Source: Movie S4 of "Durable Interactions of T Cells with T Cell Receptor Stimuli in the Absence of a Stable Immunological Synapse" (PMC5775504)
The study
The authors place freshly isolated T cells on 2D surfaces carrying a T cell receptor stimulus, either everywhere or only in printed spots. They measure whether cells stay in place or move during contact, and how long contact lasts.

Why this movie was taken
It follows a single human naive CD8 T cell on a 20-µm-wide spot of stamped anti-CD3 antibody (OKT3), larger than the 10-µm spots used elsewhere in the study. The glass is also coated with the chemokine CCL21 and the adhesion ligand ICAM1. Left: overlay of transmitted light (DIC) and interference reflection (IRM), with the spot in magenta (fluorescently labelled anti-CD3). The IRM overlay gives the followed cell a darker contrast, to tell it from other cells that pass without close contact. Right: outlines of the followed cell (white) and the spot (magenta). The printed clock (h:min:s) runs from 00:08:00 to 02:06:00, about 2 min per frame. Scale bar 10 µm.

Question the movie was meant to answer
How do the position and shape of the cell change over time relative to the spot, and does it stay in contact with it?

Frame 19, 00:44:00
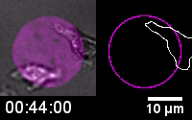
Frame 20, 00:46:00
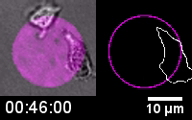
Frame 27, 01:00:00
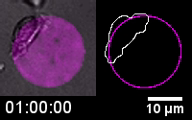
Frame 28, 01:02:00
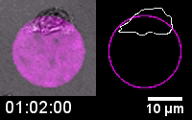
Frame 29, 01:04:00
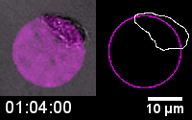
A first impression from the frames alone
Two successive laps repeat almost the same positions and shapes at a 24-min lag. Frames show: read by eye from the outlines, the cell's angular position at 44, 48, 50, 54 and 60 min recurs at 68, 72, 74, 78 and 84 min, so each pair differs by about one turn. Shape partly recurs too: at 44 and 68 min the cell is stretched with its front outside the rim and its thin tail tip at nearly the same place on OKT3, and the outlines at 50 and 74 min look very alike. Before 40 min the laps were faster and did not share this timing. Inference: crawling may be paced by a fixed substrate pattern (sticky or dense patches of the edge) or by a cell-intrinsic cycle of stretching and rear release. A similar mean speed over two laps could also give it by chance.

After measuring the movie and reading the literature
Matching laps fit steady crawling, not proven pacing
One T cell circling a printed antibody spot was in nearly the same places 24 minutes apart on two successive laps, but two laps at a similar speed would give roughly that, and a single cell does not show that the spot or the cell set a rhythm.

What is missing comes first. Only one cell, on one spot, laps a 20-um rim in these movies, so the deciding test, several cells on one spot, cannot be run. Some tests went against my reading.

A naive CD8 T cell crawls clockwise round an anti-CD3 spot, part on the antibody and part off it. The first reader saw two successive laps repeat in place and shape 24 min apart, and suggested that the spot's edge or the cell keeps time.

The place repeats in 9 of 9 frame pairs: 44-60 and 68-84 min agree within 11 degrees of one full turn, or 13 degrees when only the part on the spot, never cut by the picture border, is counted. No frame is duplicated.

Little explanation is needed. The cell slows from about 14 to 24 min per lap, and from 44 to 84 min it advances 30 degrees per frame with about 10 degrees of scatter. Two such laps nearly overlay. Whether they overlay better than that depends on the measure: p is 0.003-0.03 with whole outlines and above 0.3 with the uncut part, yet two other scores of the uncut part give 0.035 and 0.01.

The shape repeat is not established. Outlines overlap 0.72, as for other laps at the same angle, p 0.14-0.23. But this score is blunt: consecutive frames reach only 0.71. And three results point the other way: the two best of 400 windows sit at this lag (any-lag p 0.53), in-spot overlap at 24 min over the whole rim period has p 0.024, and elongation has a weak peak at 26 min (p 0.025 alone, 0.35 after allowing for lags tried). A slow cycle in the cell is therefore unlikely but not excluded.

A sticky patch should act at one angle on every lap. Over four laps angle predicted neither speed (p 0.54) nor elongation (p 0.36). That test would have caught a 35% speed change in 92% of simulations and a 20% one in 61%, so only strong pacing is argued against.

The paper already says many naive cells circle these edges, with this movie as example. Figures 4 and S2 plot no laps, and a search of the combined PDF found no lap timing. The nearest rhythm I read about, in T cells in 3D matrix, lasts about 100 s, too fast to see here.

Seen: one cell, one pair of matching laps, a slowdown. Inferred, about 72%: similar speed explains the match. Untested: cause of the slowing, and whether any other cell does this.

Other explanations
(1) Fixed substrate pattern, about 10%. For: residual correlation 0.73; the cell crosses the bottom faster than that lap's average in 4 of 4 laps, a sector picked afterwards. Against: sector times correlate only 0.10-0.22 on average between laps, p 0.16-0.25; smoothed OKT3 varies by about 15% or less along the rim. Modulation of 20% or less is not excluded. (2) Intrinsic shape cycle of about 24-26 min, about 8% (raised from my first estimate of 3%). For: over frames 1-41, outlines inside the spot overlap more at the 24-min lag than expected (0.773 against 0.751 overall, p 0.024; whole outline p 0.078), and elongation autocorrelation is 0.35 at 26 min (p 0.025 alone), 0.36 and 0.44 at 24 and 26 min in frames 16-41. Against: elongation at exactly 24 min over frames 1-41 is -0.03 (p 0.52), the 26-min value is p 0.073 for lags 22-26 and p 0.35 over all lags tried; frames with aspect ratio 2.1 or more come at 14, 24, 42-46, 60, 66-68, 86, 94, 124 min, unevenly. The elongation test finds a planted rhythm equal to the noise in 85% of runs, half as large in 32%. (3) Outlines cut by the border as the main cause of the better-than-chance match, about 10%. For: cut and uncut angles differ by up to 10 degrees (frame 19), and excluding off-spot area moves the 10-degree test from p about 0.03 to above 0.3. Against: the p 0.01-0.035 scores survive it.

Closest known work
PMC5775504 (source; opened): reports the circling itself, with this cell as example; what is left is only lap timing and its slowing in 1 cell. PMC9090490 (opened, passages read): mouse effector CD8 T cells in 3D matrix show shape oscillations of about 100 s (front widening with uropod retraction, then extension); same idea of an intrinsic cycle, but about 14 times faster and below the 2-min sampling here. PMC3954838 (not opened, abstract opening): CD4 T cells on activation spots within an adhesion field, about asymmetric division. PMC10942803 (not opened, abstract opening): myoblast rotation bias on ring patterns. Eight searches returned nothing on lap-to-lap repetition in a single T cell.

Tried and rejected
First outline fill failed in some frames, replaced (none missing). Smooth-slowdown null with phase-random residuals: p 0.004-0.006 whole outline, 0.31-0.34 unclipped, both frames 1-41. Lap 3 against lap 4 step profile: r 0.63 over 8 steps, 0.09 over 10, 0.14-0.25 unclipped. Aspect-ratio profile r 0.42, permutation p 0.10, better (0.56) when shifted two frames. The power check of the 9-point match was poor and non-monotonic (0.25, 0.50, 0.0), so it cannot carry a negative claim. Consecutive-frame control for the shape overlap was barely above background, 0.711 against 0.694, so the shape test cannot exclude a real but modest recurrence. My first report said elongation had no peak near 24 min; a check shows a weak one at 26 min, and that statement is withdrawn.

